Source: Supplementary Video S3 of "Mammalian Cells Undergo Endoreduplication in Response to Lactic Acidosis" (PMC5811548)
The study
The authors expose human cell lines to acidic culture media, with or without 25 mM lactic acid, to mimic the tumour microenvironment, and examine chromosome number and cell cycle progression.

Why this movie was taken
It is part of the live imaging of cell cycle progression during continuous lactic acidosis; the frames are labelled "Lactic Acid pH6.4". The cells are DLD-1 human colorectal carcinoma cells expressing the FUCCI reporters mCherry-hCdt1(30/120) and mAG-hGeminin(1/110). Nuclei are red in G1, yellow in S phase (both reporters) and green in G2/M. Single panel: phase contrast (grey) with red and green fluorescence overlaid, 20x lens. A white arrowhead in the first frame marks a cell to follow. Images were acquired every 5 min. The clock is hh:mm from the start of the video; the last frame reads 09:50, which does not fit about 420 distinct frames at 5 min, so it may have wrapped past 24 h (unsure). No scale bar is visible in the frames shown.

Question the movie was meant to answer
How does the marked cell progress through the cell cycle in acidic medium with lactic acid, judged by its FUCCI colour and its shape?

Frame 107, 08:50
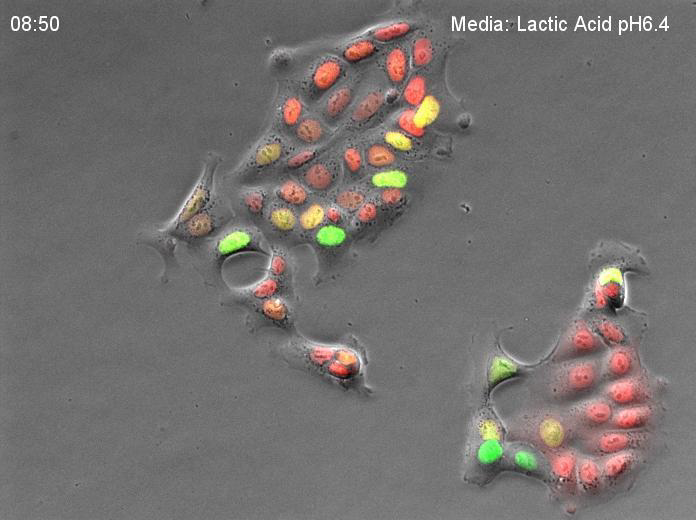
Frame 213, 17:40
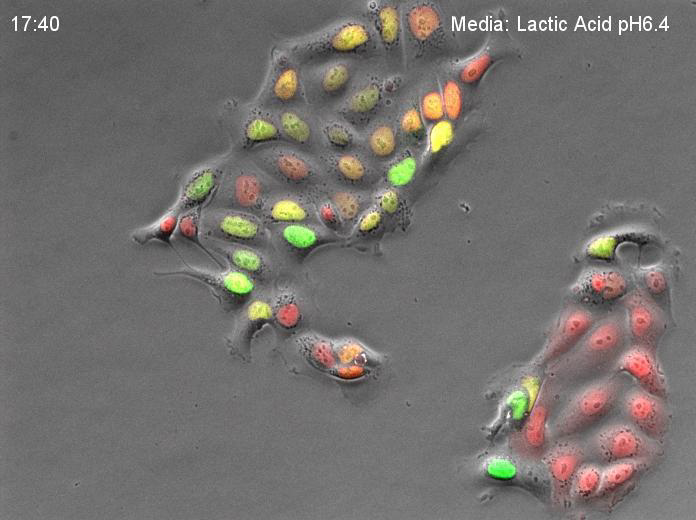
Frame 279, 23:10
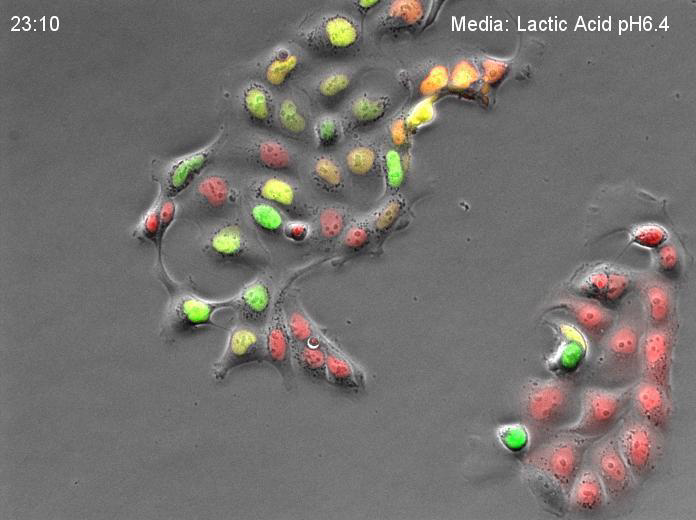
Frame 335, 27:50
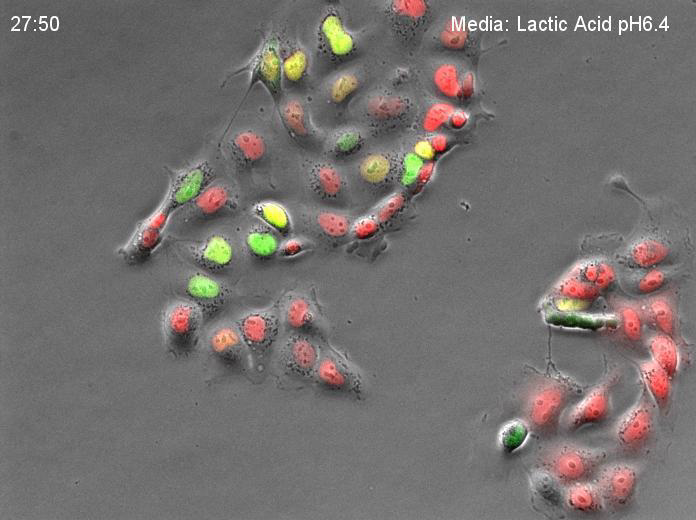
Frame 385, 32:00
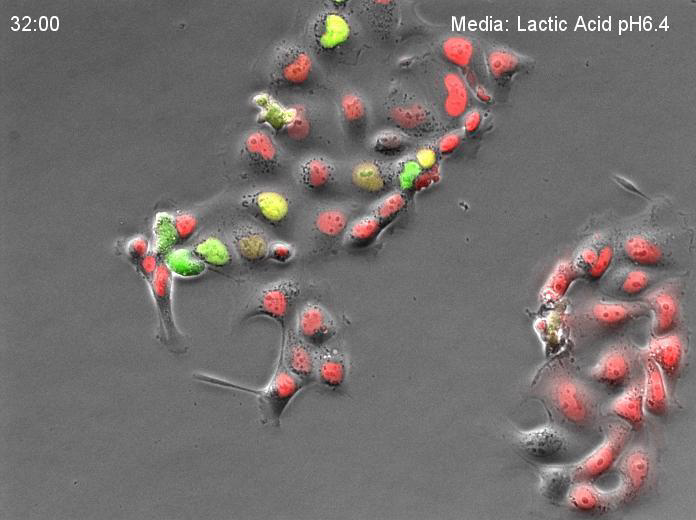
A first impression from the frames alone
Two kinds of reversal: weak double-positive cells may be backing out of S-phase entry rather than skipping mitosis. The frames show many nuclei that reach only a dim double-positive state by 12:00-18:00, never become geminin-dominant, and mostly return to hCdt1 alone by about 28:00-32:00. Strongly geminin-positive nuclei hold on longer, and the marked cell is the last flat one to revert. APC/C-Cdh1 inactivation is normally treated as a commitment step into S phase. My inference is that the weak group lost that commitment before or during replication and may be 2N or partly replicated, while only the bright group truly skips mitosis at 4N. Counting every loss as a skip could overstate tetraploidy.

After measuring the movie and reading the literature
Dim and bright cells both reset without dividing
In acidic, lactate-rich medium, 15 followed cells switched from a replicating-type colour back to the pre-replication colour without a visible division; the three dimmest did so first, but no separate dim class could be shown and whether the dim cells had copied their DNA was not measured.

Whether the dim cells copied their DNA cannot be decided: no movie carries a DNA or S-phase marker. What can be followed is colour and shape.

In acidic, lactate-rich medium 14 of 22 long-tracked nuclei, and 15 with the marked cell, gained the geminin reporter and lost it with no visible rounding or daughters, returning to hCdt1 alone. The 3 weakest did so at 18-19 h and were the 3 earliest; 9 middle cells at 22-32 h; the 3 brightest at 31-45 h. So the first reader's core observation stands.

The two-group picture does not. Video S2 is this same field with another colour balance. Near 20 h green exceeds red in 24 of 31 nuclei there, against 13 of 33 in S3, so 'never geminin-dominant' is a matter of display. Peaks run from 26 to 160 without a resolved gap, although 15 cells could hide one. Peak tracks loss time (rho 0.80), but a reporter that rises until destroyed must do so in part; the level at 14 h gives 0.58, and 0.49 (not significant, n=11) after correcting for own red level. The hCdt1 dip does not separate weak from bright.

Evidence on commitment points both ways. Four dim yellow control nuclei divided, so pale colour does not prove lost commitment. The 3 weakest acid cells stayed geminin-positive for 12-15 h and their nuclei grew 1.4-1.5x, within the range of the others. Against my reading, only 1 of 17 control dividers was as dim as these three, several control cells ramped faster, and weakest-first is what early withdrawal predicts. Control and acid displays look alike but are not proved equal.

Flat loss of dim and bright signal recurs in both independent acid movies, with 3 cells in S4 and 8 in S5 finishing before release. After release 5 dim reverters reached 869-1666 px, 6 bright ones 1147-2032 and 4 never-entered cells 828-1269: overlapping, so no ploidy conclusion.

The paper calls flat return endoreduplication, pools S and G2 cells after release (Fig. 4f,i), and gives no DNA content for tracked cells. Flat reversal after APC/C inactivation is known from CDK4/6 loss and from DNA damage, there ending at 4N. What is left as new is small: the spread of timing and level in one field.

My preference, inferred, is one stall-and-reset behaviour whose timing and reporter level set brightness (about 0.5). That the weakest 3 left S phase below 4N stays possible (about 0.3). The caution about counting every reset as genome doubling is fair; two kinds are not shown.

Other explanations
1. The reader's reading: weak cells leave before or during replication and are under 4N (about 0.3, for the weakest 3 only). For: 3 of 3 weakest are earliest, and are at or below the lowest of 17 control dividers. Against: 12-15 h geminin-positive, partial hCdt1 fall, nuclear growth in the range of bright cells. Size after release is inconclusive: 5 dim reverters (first peak 35 or less; S4 469, S5 538, 542, 544, 563) reached 869-1666 px, 6 bright ones 1147-2032 px, 4 never-entered cells 828-1269 px. Three of 5 dim cells exceed the never-entered range, one only just (1285), and only 2 of 5 (538, 542) had reverted before release.
2. Reporter expression differs between cells (two separately transduced lentiviruses). For: control peaks 28-98, red 0-49. Against as sole cause (about 0.1): peak divided by own G1 red still tracks loss time, rho 0.82, p=0.002, n=11.
3. Acid lowers reporter synthesis, so the same phase looks dimmer. Not testable here.
4. Display scaling: explains 'never dominant', not the loss.
5. Missed mitosis, track swap, death or bleaching: crops show one continuous nucleus with red kept or rising. Crops are 2 h apart, so a brief event cannot be fully excluded, but no daughter pairs follow. One swapped track (o328) was excluded.

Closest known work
Nearest opened: PMC10338338 (Cornwell 2023, passages). Cells past APC/C inactivation lose CDK2 activity and reactivate APC/C without mitosis, and cells nearer S entry at treatment are likelier to exit; reverters are described as G0-like with 4N DNA. Same: flat APC/C-reporter reversal. Differs: mitogen or CDK4/6 loss, no acidosis. 
PMC5811548 (source, opened): same flat reversal in these cells; no weak/bright split. 
PMC12316910 (opened, passages): DNA damage in G2 collapses FUCCI RPE1 cells to a tetraploid G1-like state, p53/p21 dependent; DLD-1 is p53-mutant (established knowledge), so the cause may differ. 
Not opened: PMC5983510 (abstract), reversal possible only until APC/C-Cdh1 inactivation; PMC13548072 (abstract opening), acidity and lactate delay the kidney cell cycle.
Left as new: only the spread of peak geminin and loss times in acidosis, with the 3 weakest being the 3 earliest of 15. It is descriptive and from one field.

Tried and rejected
First parallel segmentation printed nothing and was redone. First tracker broke many tracks; replaced by lower threshold, stitching and visual crops. S2 was considered a repeat and dropped as the same field. Two-class mixture: not supported, low power. Nuclear area as a DNA proxy: uninformative. Next-cycle nuclear size as a ploidy test: small groups, overlapping ranges, most dim cells reverted after release. Automated reversal calls that were mitoses, deaths or clumps (for example S4 474, 484, 490, 501, 503; S5 566, 568, 593, 594) were not counted. Searches for S-phase withdrawal gave no direct match; two last searches, on acidosis polyploidy and on exit before APC/C inactivation, could not be run because the calls were used up, so the literature check is incomplete.

